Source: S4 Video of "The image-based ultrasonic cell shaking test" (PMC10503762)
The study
The authors develop a method for applying a calibrated ultrasonic vibration to living cells and filming them at the same time. Human osteosarcoma MG-63 cells are seeded on a clear PMMA (plastic) strip, inside a PDMS well holding culture medium. The strip is glued at one end to a 20 kHz sonotrode and is cut to a length that resonates at that frequency.

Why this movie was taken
It is one of several example recordings of cells during excitation, centred on a single cell. Imaging is by transmitted light through a 40x phase contrast objective with pulsed laser illumination; there is no fluorescent marker. Excitation is at 20% sonotrode power. The camera runs at 500,000 frames per second (2 µs per frame); the printed clock runs from 0 to 118 µs, and one vibration cycle lasts 50 µs. Scale bar 100 µm. Broad rings in the background are laser interference from the glass cover of the camera sensor. The position filmed along the strip is not stated.

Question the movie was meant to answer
How do a cell and its different parts move and change shape, if at all, during ultrasonic vibration of the substrate?

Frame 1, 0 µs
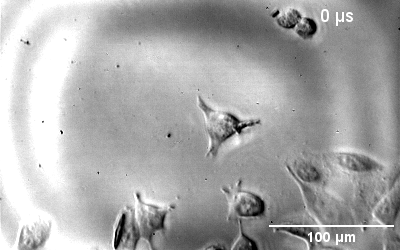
These MG-63 osteosarcoma cells are adherent, osteoblast-like cells, and the experiment asks how they deform when the plastic beneath them is shaken at 20 kHz. In such cells generally, integrin adhesions grip the substrate and link to contractile actin, while the cytoplasm and stiffer nucleus behave as a viscoelastic body. One 50 µs cycle is far too short for crawling, actin remodelling or signalling, so any change within this clip should be passive mechanics. The strip can carry cells bodily or stretch them, depending on position along the resonance, while the medium resists. At this frequency, watery medium should follow the plastic only within roughly 4 µm of it, so taller cell bodies probably feel more fluid drag than flat lamellae.

The central cell is isolated and only partly spread: a thick body about 20 µm across draws out into three tapered arms with concave edges between them, as expected of a contractile cell anchored at its tips. Its neighbours offer contrasts: broad, thin cells with distinct oval nuclei, a compact cell with short processes, and a rounded pair, perhaps post-mitotic or loosely attached. Outlines look intact, without obvious blebs. One frame cannot reveal vibration phase or strain; this is the reference shape.

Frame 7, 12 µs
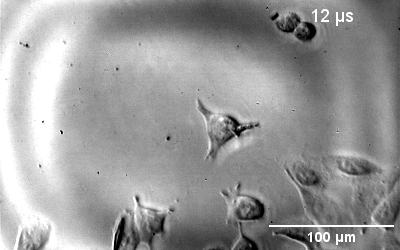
The plastic is carrying the MG-63 cells bodily through part of one vibration stroke. Substrate debris moves a little over 2 µm away from the rounded pair and toward the central cell's compact neighbour, slows, and is already at its turning point by about 10 µs. Debris across the field travels equally, so the plastic transports the cells rather than measurably stretching them. A few specks, probably in the optics, stay put, so the camera is not what moved.

The central cell's three arm tips advance almost with the debris, so its adhesions probably hold. Its thick body starts late: at 8 µs it has covered little more than half the distance of the plastic, and it is still advancing, at about 2 µm, when the plastic has stopped. Soft cytoplasm above the anchored arms is therefore probably sheared slightly, by fluid drag and inertia. The compact neighbour's body also keeps advancing past the turning point. The rounded pair and the flat cells' nuclei cover about 3 µm and slow soon after the plastic, so the pair is probably attached.

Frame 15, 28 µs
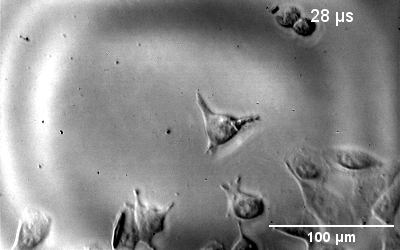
The plastic has reversed and is sweeping back toward the rounded pair, and the thick cell bodies do not reverse with it. Substrate debris and the central cell's three arm tips move together by about 5 µm, slowly at first, then faster. The central body instead coasts nearly 1 µm farther the other way until about 20-22 µs, then barely starts back, so its upper arm lengthens, the lower one shortens, and the mass leans toward the compact neighbour. That neighbour does the same: its processes ride with the plastic while its body turns late, and its thin upper margin is drawn out from the body.

The anchored arms probably lie within the layer of medium dragged by the plastic, whereas the tall bodies reach slower fluid and are held back by drag and inertia, shearing the soft cytoplasm. Two specks that oscillate by only about 0.6-1.2 µm and turn well after the plastic are probably suspended particles, consistent with such slow, late fluid. The nuclei of the flat cells follow more closely, but so does the rounded pair, which covers about 4 µm, so height is not the only factor. Shifting halos blur body edges but would not explain the lengthened arms.

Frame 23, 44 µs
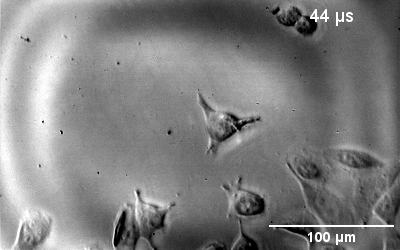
The thick cell bodies are now catching up, so the shape change at 28 µs was a delay within the cycle, not lasting damage. The plastic finishes its stroke toward the rounded pair, pauses at about 34-36 µs and starts back: substrate debris and arm tips end within about 1 µm of where they began. The central body instead travels about 2 µm toward the pair, and the compact neighbour's body 2-3 µm, still advancing as their processes slow and turn. The central cell's upper arm therefore shortens after its longest point near 32 µs, its lower arm lengthens, and its lean eases.

Elastic recoil of the stretched cytoskeleton and late-moving medium around the tall bodies probably both pull them along; these frames cannot separate the two. The central body trails the plastic by roughly 10 µs, a fifth of a cycle, which fits viscous drag and inertia acting on soft cytoplasm. The flat cells' nuclei and the rounded pair behave alike, advancing a further 1-2 µm and then turning only about 2 µs after the plastic. As the rounded cells look tall, height alone is a poor explanation of who lags. Outlines stay intact, and the arm tips show no visible slip.

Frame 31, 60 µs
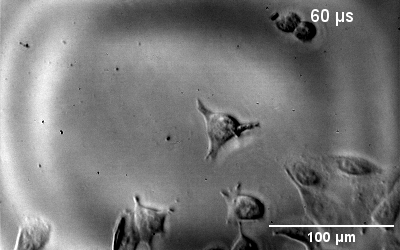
The plastic is making its stroke away from the rounded pair, and the central cell's soft body again trails its anchored arms. Debris and arm tips move about 5 µm, mostly before 54 µs, then slow near the next turning point. The body moves only about 1-2 µm, mostly late, so the upper arm shortens, the lower arm lengthens, and the remaining lean disappears.

One period after roughly 10 µs, the cell has nearly regained the arrangement it had then. This supports reversible viscoelastic shear, with the body making a smaller, delayed oscillation. Its near-straight shape at this phase therefore need not be its unstressed shape. The compact neighbour's body covers about 3 µm, also less than its processes.

The flat cells' nuclei follow the plastic closely, and the rounded pair does too, covering about 5 µm. Since the rounded cells look tall, attachment and stiffness probably matter as well as height. No arm visibly detaches.

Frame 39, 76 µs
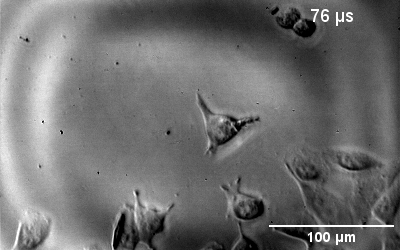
The MG-63 cells are entering their second stroke toward the rounded pair, and the central cell's anchored arms again leave its soft body behind. After a slow start near the turning point, substrate debris and the arm tips speed up and cover about 4.5-5 µm. The body meanwhile coasts about 1 µm the opposite way until about 70 µs, then hesitates before turning back. The upper arm therefore lengthens, the lower arm shortens and the lean toward the compact neighbour returns. The neighbour's processes likewise draw away from its almost stationary body.

This resembles the lag seen at 28 µs, nearly one period earlier, which strengthens the case for repeatable viscoelastic shear and argues against progressive adhesion loss. Fluid drag and inertia probably still hold the bodies back; the movie cannot separate them.

The flat cells' nuclei cover roughly 3-4 µm, so they probably lag slightly too, and the rounded pair covers about 3-3.5 µm. Outlines remain intact, and the arm tips keep pace with the debris, showing no visible slip.

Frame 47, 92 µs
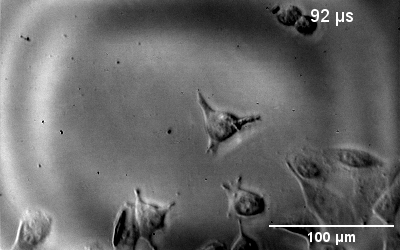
The central cell's lagging body is again catching up with its anchored arms, repeating the recovery seen one 50 µs period earlier, around 44 µs. Substrate debris and arm tips finish the stroke toward the rounded pair, turn at about 84-86 µs and begin to return, ending about 1 µm beyond their 76 µs positions. The central body instead gains about 2.5 µm and the compact neighbour's body nearly 3 µm. As a result, the upper arm shortens, the lower arm lengthens and the lean eases.

The neighbour's body only comes to rest at about 92 µs, trailing the plastic by 6-7 µs, roughly an eighth of a cycle; the central body is still creeping forward. Such delayed motion fits a soft viscoelastic mass, probably pulled by its strained cytoskeleton and by late-moving medium. The flat cells' nuclei and the rounded pair both gain about 2 µm and turn within 2-3 µs of the plastic. Recovery at matching phases argues against cumulative deformation over two cycles, though not against slower damage. Outlines remain intact, with no visible detachment.

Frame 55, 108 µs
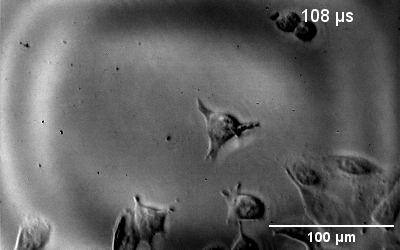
The MG-63 cells are being carried through the next stroke away from the rounded pair, and the central cell's thick body again trails its anchored arms. Substrate debris and all three arm tips move together by roughly 5-6 µm, mostly between 94 and 104 µs, then slow toward the turning point. The body advances only about 1-2 µm, so the upper arm shortens, the lower arm lengthens and the lean disappears, as it did near 60 µs, one period earlier.

The compact neighbour's body covers about 2-3 µm, roughly half the travel of its processes. The cell with pointed corners near the lower edge behaves similarly: its corners descend toward its body and the concave edge between them flattens. Lag is therefore shared by several partly spread cells, probably through drag and inertia acting on soft cytoplasm above adherent margins. The flat cells' nuclei cover about 5 µm and the rounded pair 4-5 µm, both closer to the plastic. No tip visibly slips, supporting recoverable shear at this timescale.

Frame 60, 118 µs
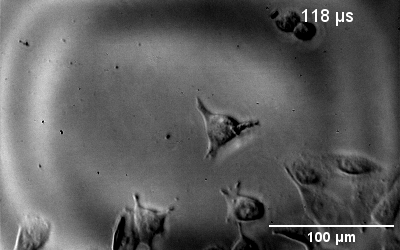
The MG-63 cells have passed the turning point and begin a third stroke toward the rounded pair, so anchored margins and thick bodies briefly move in opposite directions. Substrate debris and the central cell's arm tips pause at about 110-112 µs, then return by roughly 1-1.5 µm. The compact neighbour's body keeps drifting the other way by about 1 µm, then levels off by about 114-118 µs. The central body drifts farther, about 1.5 µm, and is still creeping at the end. The central cell's upper arm therefore starts to lengthen, and its lower arm to shorten.

This overshoot fits a delayed viscoelastic response, probably driven by inertia and late-moving medium. The rounded pair and flat nuclei reverse nearly with the plastic.

Over more than two cycles, the arms follow the substrate while the soft bodies oscillate less and later. With outlines intact and no visible slip, the deformation looks reversible, although 118 µs cannot exclude slower injury or biochemical responses.

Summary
Adherent MG-63 cells grip the plastic through their spread margins, while their thick, soft bodies sit higher in medium that probably resists the motion. At 20 kHz the plastic carried the margins back and forth by about 6.5 µm, turning at roughly 10, 35, 60, 85 and 110 µs, without measurable stretching of the plastic itself (under about 0.1%). The central cell's three arm tips kept pace with substrate debris, but its body moved only about 3 µm and roughly 10 µs later. On strokes toward the rounded pair (28 and 76 µs), the upper arm lengthened, the lower arm shortened and the body was left behind, coasting the other way at first. The body caught up around 44 and 92 µs, and the return strokes removed the lean by 60 and 108 µs. By 118 µs a third such stroke was starting. The compact neighbour behaved similarly, with a lag of about 7 µs, whereas the nuclei of flat cells and the rounded pair followed the plastic within 2-3 µs. This cyclic shear is probably viscoelastic, with fluid drag and inertia working against cytoskeletal tension; active remodelling is too slow to contribute.

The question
The movie answers partly. It clearly shows that the cell changes shape and that its parts move differently: at 28 µs the arm tips have moved with the plastic while the body stays behind, and at 60 µs the cell is nearly straight again. Positions one period apart agree to about 0.1 µm for the central cell, so the deformation is reversible at this resolution over two cycles. No arm visibly slips or detaches. In the study's recording beside a scratch, cell margins likewise move nearly with the scratched plastic while a three-armed cell's body lags, which supports reading the margins as attached. The movie does not show vertical motion, the shape before shaking or motion inside the nucleus. Nor does it separate drag from inertia, and shifting halos limit measurement of body edges.

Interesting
1. The rounded pair follows the plastic better than the partly spread bodies, although it looks tall. Stiff cortices, as reported for mitotic cells (PMC7423972), or broad attachment could explain this; rounded HeLa cells stay more elastic than viscous up to about 40 kHz (PMC8131594). I am fairly sure of the difference, not of the cause. Confocal height, adhesion and mitotic markers, plus actin or myosin inhibitors, would test it.

2. The central cell's upper arm, measured from tip to body centre, varies by roughly a sixth between 28 and 60 µs, and the lower arm by about a quarter, without visible rupture. Because the body probably leans over its base, much of this may be shear rather than stretch. Membrane folds or flexible actin links may absorb the strain. Propidium iodide and calcium imaging after excitation would reveal small leaks or signalling, and blebbistatin or latrunculin would show whether actomyosin limits the deformation.

3. Two specks oscillate by only about 0.6-1.2 µm and lag the plastic by 14-18 µs. Their small amplitude and delay together fit particles suspended roughly 7-9 µm above the plastic, in medium that is dragged weakly and late. The lagging cell bodies fall between these specks and the plastic. I am confident of the motion, less that the specks float freely. Varying medium viscosity and amplitude while tracking added beads at known heights and labelled nuclei would separate drag from cell mechanics.

